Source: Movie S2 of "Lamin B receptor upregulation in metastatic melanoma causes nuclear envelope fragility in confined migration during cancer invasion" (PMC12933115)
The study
The authors squeeze cultured human cells to a set height in a PDMS confinement device, mimicking tight tissue spaces, and test how nuclear envelope proteins affect the response of the nucleus.

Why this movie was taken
It is part of an siRNA screen of nuclear envelope genes chosen from melanoma expression data. All cells are 1205Lu human melanoma cells, imaged by confocal microscopy before and after confinement to 3 µm (the caption's "3mm" is evidently a typo); "Confined" is printed once confinement is on. mCherry-NLS (inverted grayscale, dark = bright signal) is a soluble nuclear protein that reports leakage into the cytoplasm. GFP-cGas (green) is a cytosolic DNA-binding probe that reports chromatin exposed to the cytoplasm. Arrowheads, where present, were added by the authors to mark GFP-cGas foci. Eight panels, top row left to right: no siRNA, non-targeting siRNA (siNT), emerin, NUP93; bottom row: Lap2β (labelled "siLab2B"), CHMP2A, lamin B2, LBR (lamin B receptor). One frame per 120 s, clock 0 to 58 min. Scale bars 10 µm.

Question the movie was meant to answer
Does depleting each of these proteins change whether the nuclear envelope leaks or ruptures under confinement?

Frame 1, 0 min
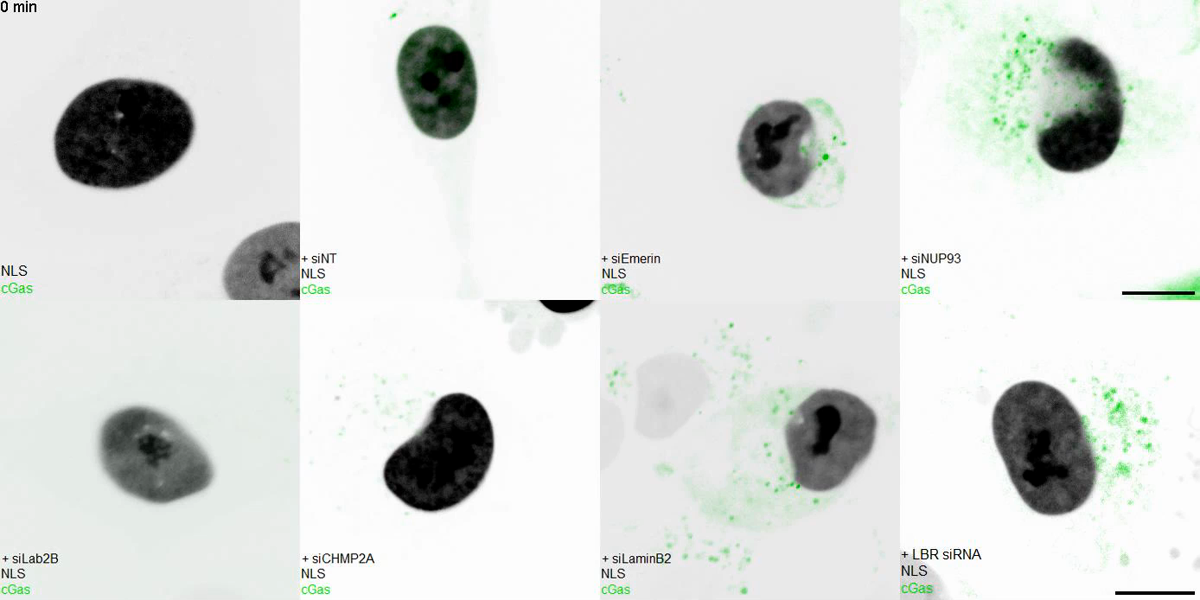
These melanoma nuclei are still sealed and unsqueezed ("Confined" is not yet printed). In every panel import is outpacing loss, holding mCherry-NLS inside with a sharp edge and almost none in the cytoplasm. The reporter also concentrates in dark bodies that are probably nucleoli, most clearly in the emerin, lamin B2 and LBR cells.

The barrier is a double membrane perforated by pores and backed by lamins. Emerin, Lap2β and LBR link the inner membrane to lamina and chromatin, NUP93 is a pore scaffold, lamin B2 is part of the meshwork, and CHMP2A belongs to the ESCRT-III machinery that reseals holes. Flattening to 3 µm should raise envelope tension and nuclear pressure, so each depletion tests resistance to rupture or repair afterwards. A hole would let NLS escape and cGAS bind exposed DNA.

Where visible, cGAS lies mostly in cytoplasmic puncta, often beside one face of the nucleus; these existing puncta are not evidence of rupture. The siNT nucleus already carries diffuse cGAS, perhaps trapped at an earlier mitosis or rupture. The NUP93-depleted nucleus is deeply indented, with NLS fading toward the hollow, and the CHMP2A-depleted one is bean-shaped. With one cell or so per condition, these shapes may be ordinary variation rather than knockdown effects.

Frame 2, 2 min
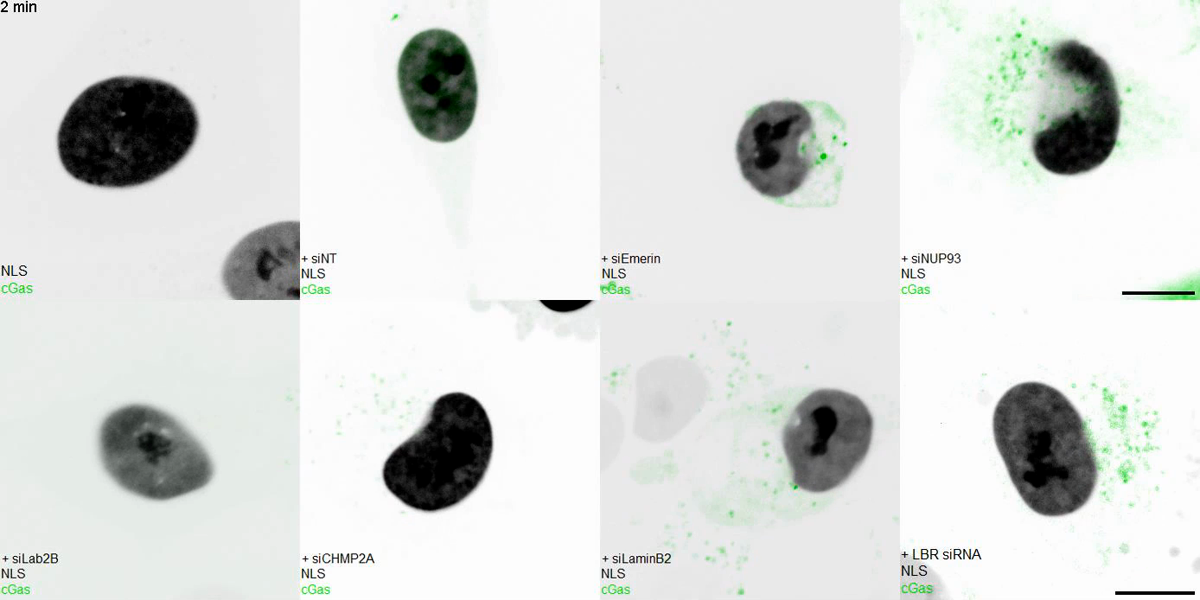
All eight nuclei are still sealed before squeezing, and over these two minutes import keeps mCherry-NLS inside with no new cytoplasmic haze, even in the knockdowns. Depletion alone is therefore not causing visible leakage in these cells, which gives a steady baseline for confinement.

The pale hollow in the NUP93-depleted nucleus persists. A soluble protein should even out across a nucleus within seconds, so a lasting fade is probably the envelope sloping out of the optical section rather than NLS draining through a hole.

The cytoplasm stays active around these stable nuclei. In the emerin-depleted cell, the faint cGAS-filled margin has become squarer, probably through ordinary edge remodelling, while its brightest punctum stays beside the nucleus. The scattered cGAS puncta in the NUP93 and LBR cells shift slightly but do not collect on the nuclear rim, and the siNT nucleus keeps its diffuse cGAS, so neither signal reports newly exposed chromatin.

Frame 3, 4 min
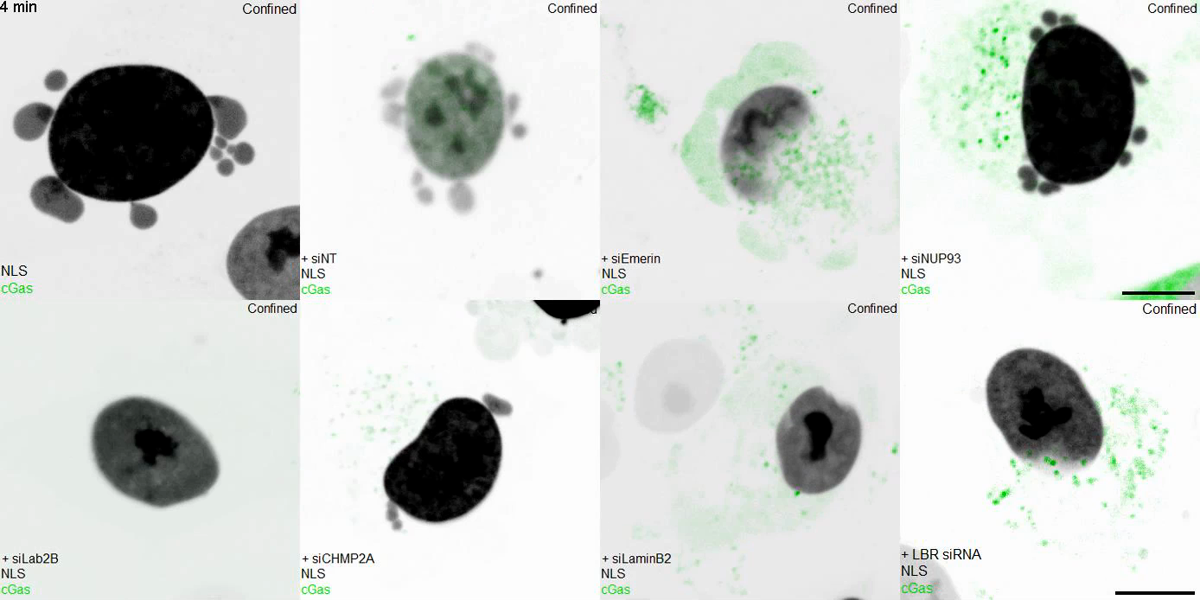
Confinement is now on, and several nuclei are flattening, spreading and herniating without obvious rupture. The untreated, siNT and NUP93-depleted nuclei have broadened and put out multiple rounded blebs, while the CHMP2A-depleted nucleus has only a few. Squeezing probably raises nuclear pressure and pushes membrane through weak spots in the lamina. The blebs hold mCherry-NLS with sharp edges and the surrounding cytoplasm stays clear, so their membranes still retain protein. The siNT nucleus pales as it widens by about half, yet its total NLS hardly changes, so it is thinning rather than leaking. No clear new cGAS focus marks the blebs, and the controls show that blebbing needs no knockdown.

The NUP93-depleted nucleus has filled its hollow, consistent with a folded surface being pressed flat.

The Lap2β-depleted nucleus spreads by roughly a third without blebbing, so flattening alone has not yet herniated it. The lamin B2- and LBR-depleted nuclei barely change in area and do not bleb, perhaps because they are flattened less. The emerin-depleted cell has rounded cGAS-filled cytoplasmic lobes. Its nucleus and the LBR-depleted one fade along one side beside cGAS puncta, but a sloping envelope could explain this, so rupture is unproven.

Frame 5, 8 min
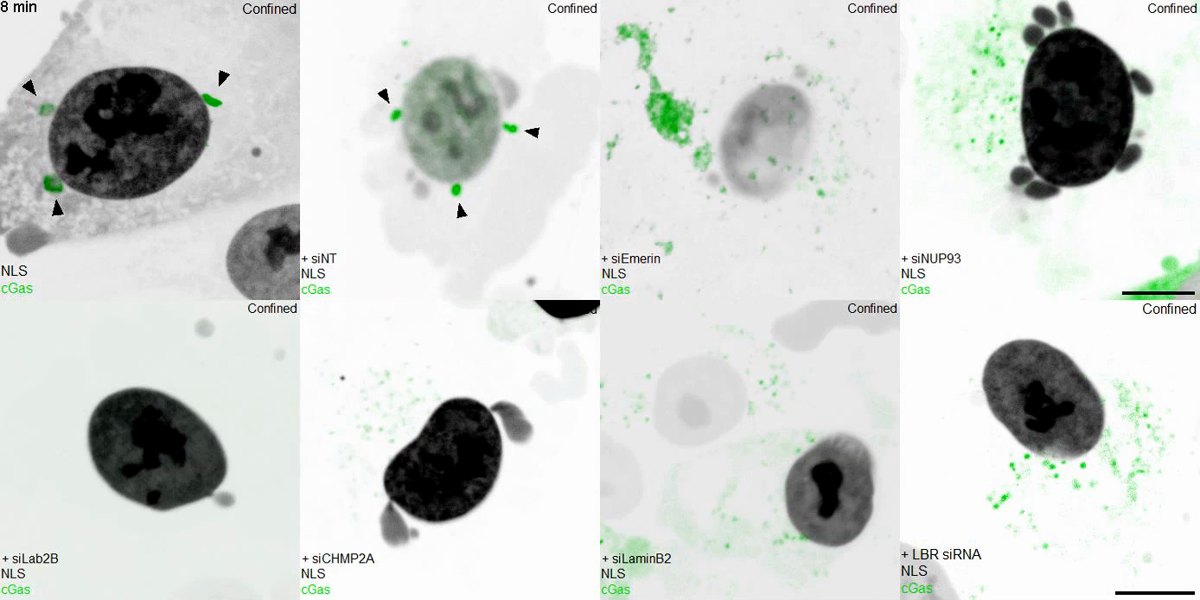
The untreated and siNT nuclei are now rupturing, apparently at their blebs. By 6 min, mCherry-NLS has begun spilling into the cytoplasm and the first cGAS foci mark the rim. By 8 min each nucleus carries three foci where blebs had been, most blebs have collapsed, and the untreated nucleus has paled enough to show its nucleoli. Escaping protein probably relieves the pressure while cGAS enters the torn blebs and binds their chromatin.

The NUP93-depleted nucleus holds its NLS as its blebs enlarge, but by 8 min a faint NLS haze spreads from one bleb cluster, so its first tear is probably just opening. The CHMP2A-depleted nucleus's two herniations grow while its cytoplasm stays clear. The Lap2β-depleted nucleus has spread further and just formed a small bleb. The lamin B2-depleted nucleus has rounded out its notch, and the LBR-depleted one has regained a sharper edge, supporting a sloping envelope rather than a leak.

The emerin-depleted nucleus has already lost about half of its NLS by 6 min, with small NLS-bearing blebs at its edge but no clear rim focus. The escaped protein does not build up around it, and its cytoplasmic lobes have lost their diffuse cGAS too. The whole cell has therefore probably broken open, so this loss cannot be read as a nuclear rupture alone.

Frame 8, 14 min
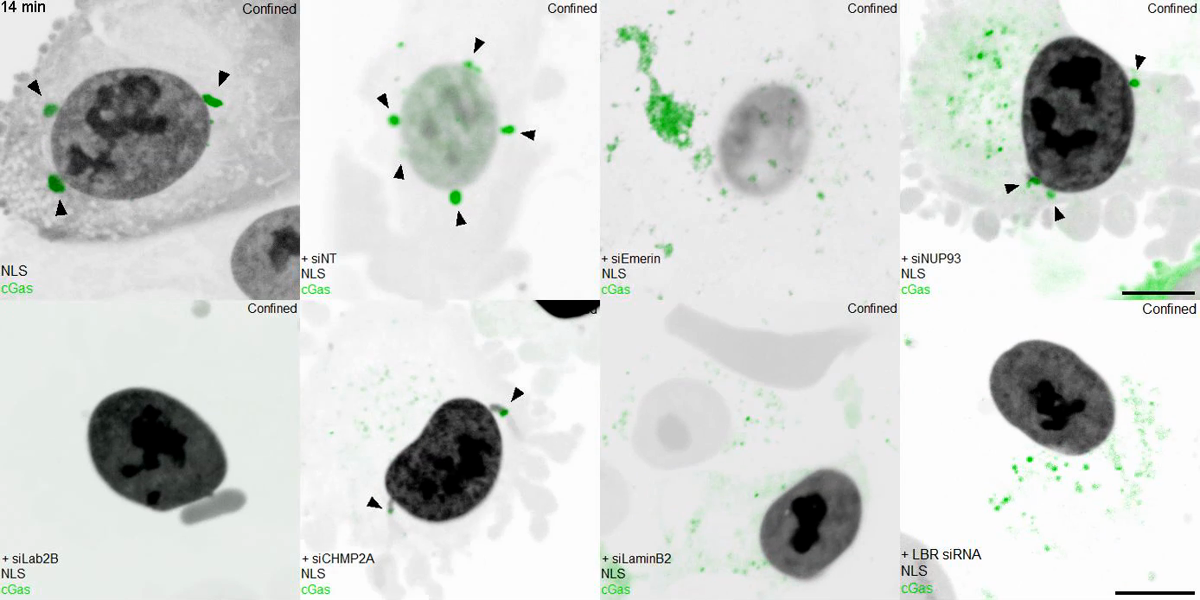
The NUP93- and CHMP2A-depleted nuclei have now ruptured like the controls, only slightly later, and bleb by bleb. By 10 min most NUP93 blebs and one CHMP2A bleb have emptied, and by 12 min nearly all the rest follow. The CHMP2A nucleus's second bleb kept much of its NLS after the first tore, so one tear probably does not relieve the pressure fast enough to spare other weak spots. Its bleb necks stay behind as short NLS-holding stubs tipped with cGAS. Escaped mCherry-NLS fills the cytoplasm and rounded cell-edge protrusions, the NUP93 nucleus pales, and cGAS foci mark the collapsed blebs where chromatin is probably exposed.

The control foci persist, more compact in the untreated cell, while siNT adds two more by 10 min, where its last blebs collapsed. None of the leaking nuclei has clearly regained its NLS, so repair cannot be judged.

The Lap2β-depleted nucleus extrudes a longer, still-sealed herniation. The lamin B2 nucleus shifts and its wrinkled edge smooths; it and the LBR nucleus stay intact.

The emerin cell's edge blebs are gone by 14 min, and its almost motionless cGAS puncta and pale nucleus fit general cell damage.

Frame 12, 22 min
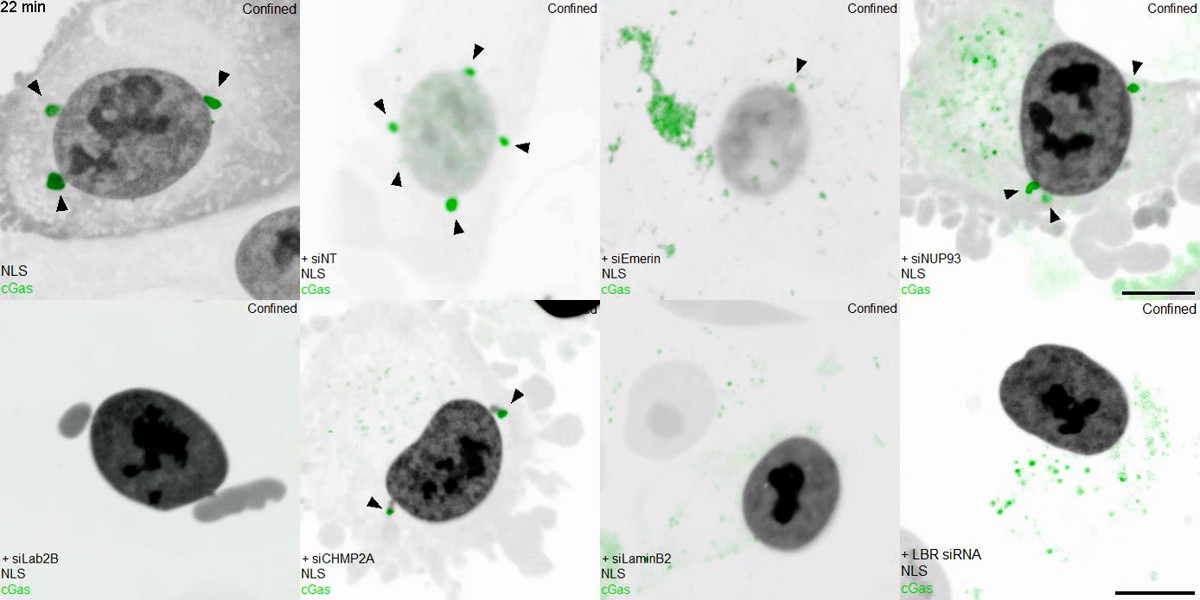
The ruptured nuclei are still losing mCherry-NLS faster than import can restore it, so repair is not catching up. The NUP93- and CHMP2A-depleted nuclei keep paling while escaped NLS fills their cell-edge blebs. Their cGAS foci persist at the collapsed herniations, and the CHMP2A cell's weaker one brightens into a compact spot as more cGAS binds. The control foci also persist, suggesting lasting cGAS binding to chromatin, which does not itself prove that the holes stay open.

The emerin-depleted nucleus gains a small, faint rim focus by 16 min, and it stays put. This strengthens the case for a local envelope rupture, which I had played down in favour of general cell damage, though damage may still contribute.

The Lap2β-depleted nucleus grows a second bleb on its opposite side from 16 min as the first lengthens and becomes lobed. Both retain NLS without cGAS, so this membrane is yielding without tearing, perhaps because it extends more easily.

The lamin B2-depleted nucleus turns and shifts, and the LBR-depleted one becomes slightly notched; both remain sealed.

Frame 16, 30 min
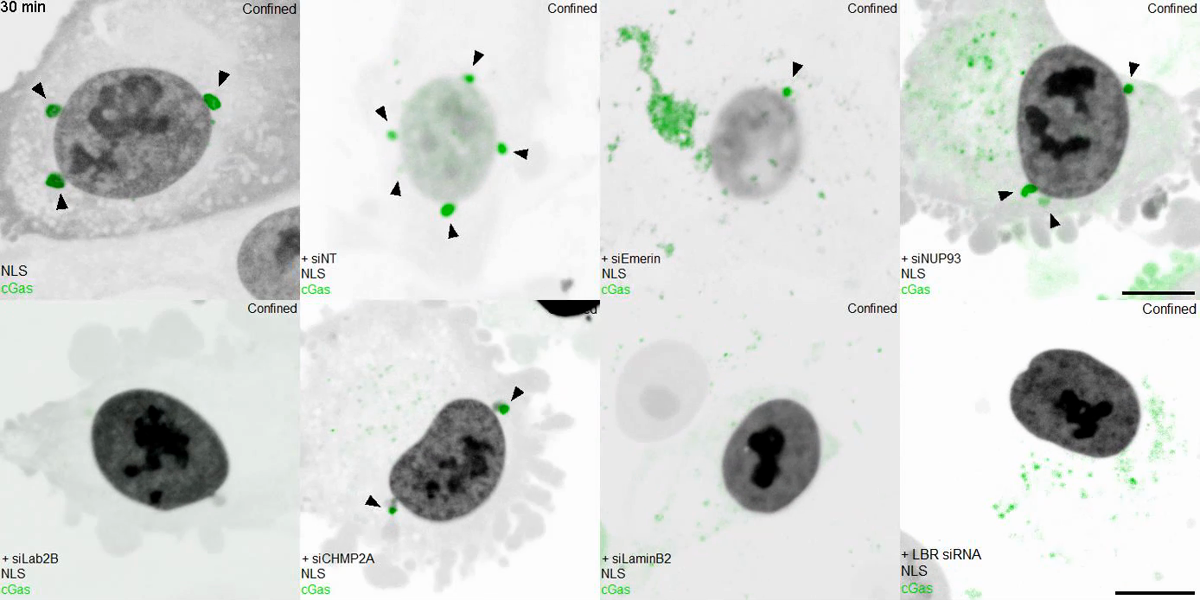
The Lap2β-depleted nucleus has now ruptured, in sequence: its long, lobed herniation is gone by 24 min while the opposite bleb still holds NLS, then that one pales by 26 min and is gone by 28 min. mCherry-NLS appears in the cytoplasm and rounded cell-edge protrusions, which argues for tearing rather than retraction. My earlier reading of a membrane that yields without tearing holds only up to 22 min; rupture was delayed, not prevented.

A barely visible cGAS spot appears where the second bleb emptied by 28–30 min, far dimmer than the control foci. The herniations may have held nucleoplasm with little chromatin, or this cell's low cGAS may make binding look weak. At the first site a tiny NLS-filled bulge has begun to grow by 30 min, so some membrane there may already be holding protein again. The nucleus remains dark, so it has kept much of its NLS so far.

The emerin-depleted nucleus's rim focus brightens and sharpens, further supporting local rupture. The other ruptured nuclei keep their foci without clear NLS recovery. The lamin B2-depleted nucleus drifts and the LBR-depleted one shifts slightly, both sealed; faint cGAS beside the former is diffuse and probably cytoplasmic.

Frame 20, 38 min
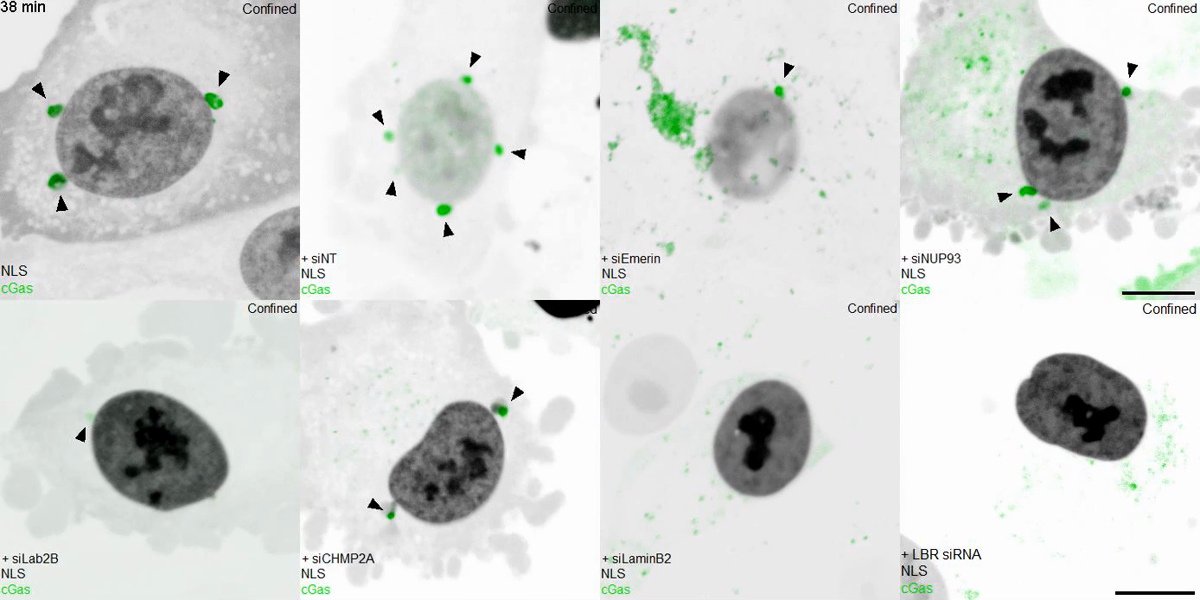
The Lap2β-depleted nucleus is refilling a collapsed herniation and probably tearing it again. Where its long herniation had been, the small mCherry-NLS bulge swells and darkens from 32 to 36 min, then is gone by 38 min while the nucleus beside it looks unchanged. That pattern fits brief resealing, refilling under pressure and renewed rupture at one weak site; in other cells, nuclear blebs are known to be persistent sites of rupture [PMC13761373]. On the opposite side, the faint cGAS focus roughly doubles in strength and stays at the rim, so some DNA is accessible there, though labelling remains dim.

The CHMP2A-depleted nucleus may be starting to regain closed compartments too. From about 32 min a new pale NLS pocket inflates beside one cGAS-tipped stub and another follows beside the second, while the nucleus itself stops losing NLS after about 34 min. Resealing is possible but not shown.

In the untreated cell, the foci turn patchy and partly hollow, suggesting that the cGAS-bound chromatin is rearranging. Cell-edge blebs in the NUP93-depleted cell keep changing shape, consistent with an active cortex. The lamin B2 and LBR nuclei drift slightly, with the LBR nucleus creased, but both remain sealed.

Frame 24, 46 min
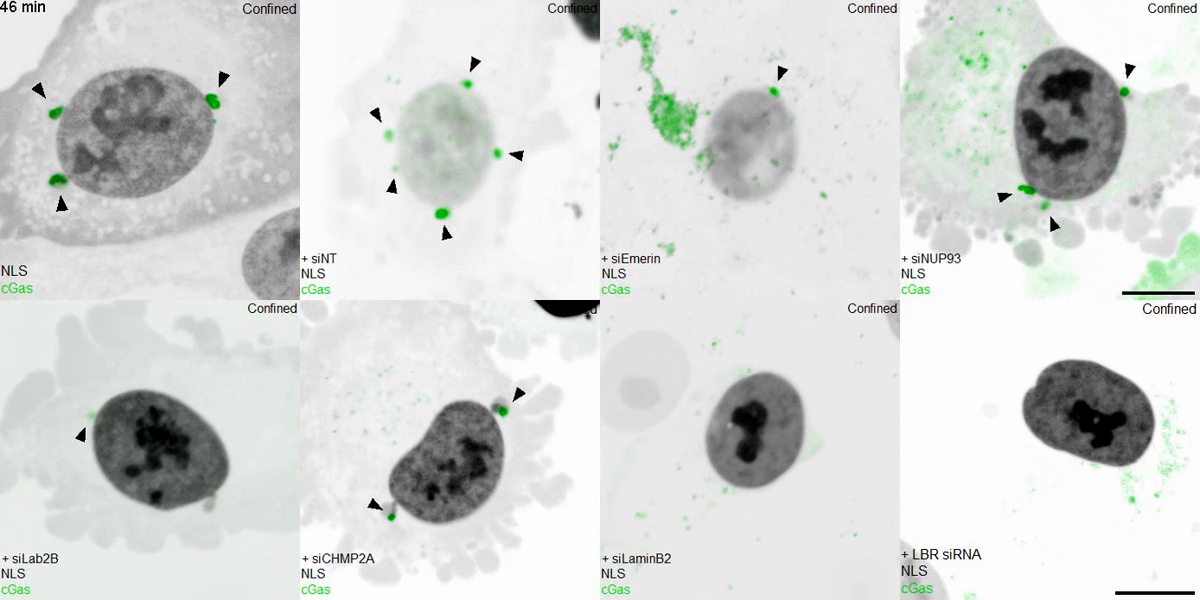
The ruptured nuclei have reached a plateau, but two of them are still rebuilding NLS-holding compartments. In the Lap2β-depleted cell the bulge that emptied by 38 min reappears from about 42 min at the same site and grows, now with a trace of cGAS at its base, as expected if this spot tore and partly closed again. In the CHMP2A-depleted cell both pale pockets beside the foci keep enlarging and the nucleus holds its mCherry-NLS steady.

Elsewhere no sealed nucleus ruptures and none clearly regains NLS. In the untreated and siNT cells the ratio of nuclear to cytoplasmic NLS stays level, so import and leakage are probably near balance there. The CHMP2A-depleted nucleus is doing no worse than these controls, so its leak cannot be pinned on loss of ESCRT-III repair.

The cGAS foci stay at their rupture sites, consistent with stable binding to chromatin. The hollow look of the untreated cell's foci lessens, so the rearrangement I suggested may partly be a change in which slice of them is in focus.

The NUP93-depleted cell's edge blebs swell, shrink and are replaced within minutes, so its cortex remains active. The lamin B2-depleted nucleus pales slightly, but a neighbouring nucleus fades with it and no NLS appears outside, so bleaching or focus is likelier than a leak. It and the LBR-depleted nucleus still hold.

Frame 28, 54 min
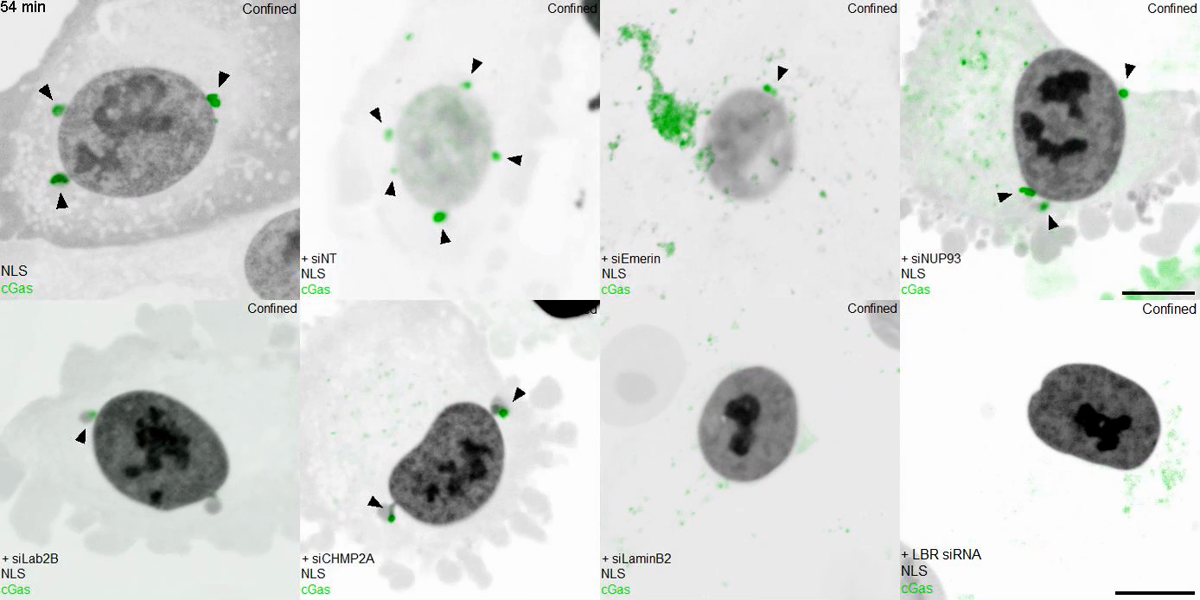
The Lap2β-depleted envelope is now rebuilding a compartment at both rupture sites. From 50 min mCherry-NLS collects in a small bulge beside its cGAS focus, which has nearly doubled in strength since 46 min, while the bulge on the opposite side keeps growing. Both are denser than the surrounding cytoplasm, so closed or nearly closed membrane probably holds nuclear protein there. Nuclear pressure may be refilling the collapsed herniations after partial resealing. Brighter cGAS beside a filling bulge suggests that chromatin exposed at the tear stays labelled even as protein is retained next to it. A focus shift is a weaker explanation, because the nucleus itself looks unchanged.

The CHMP2A-depleted nucleus shows a slight reversal: its NLS edges up while its cytoplasm pales, so import may now exceed leakage. Bleaching would dim both together.

The other ruptured nuclei keep their cGAS foci without clear NLS recovery. The NUP93-depleted cell continues to remodel its edge blebs. The lamin B2- and LBR-depleted nuclei shift, the latter still notched. The lamin B2 nucleus pales further along with its neighbour, yet both nuclei keep a sharp NLS edge, clear cytoplasm and no rim foci.

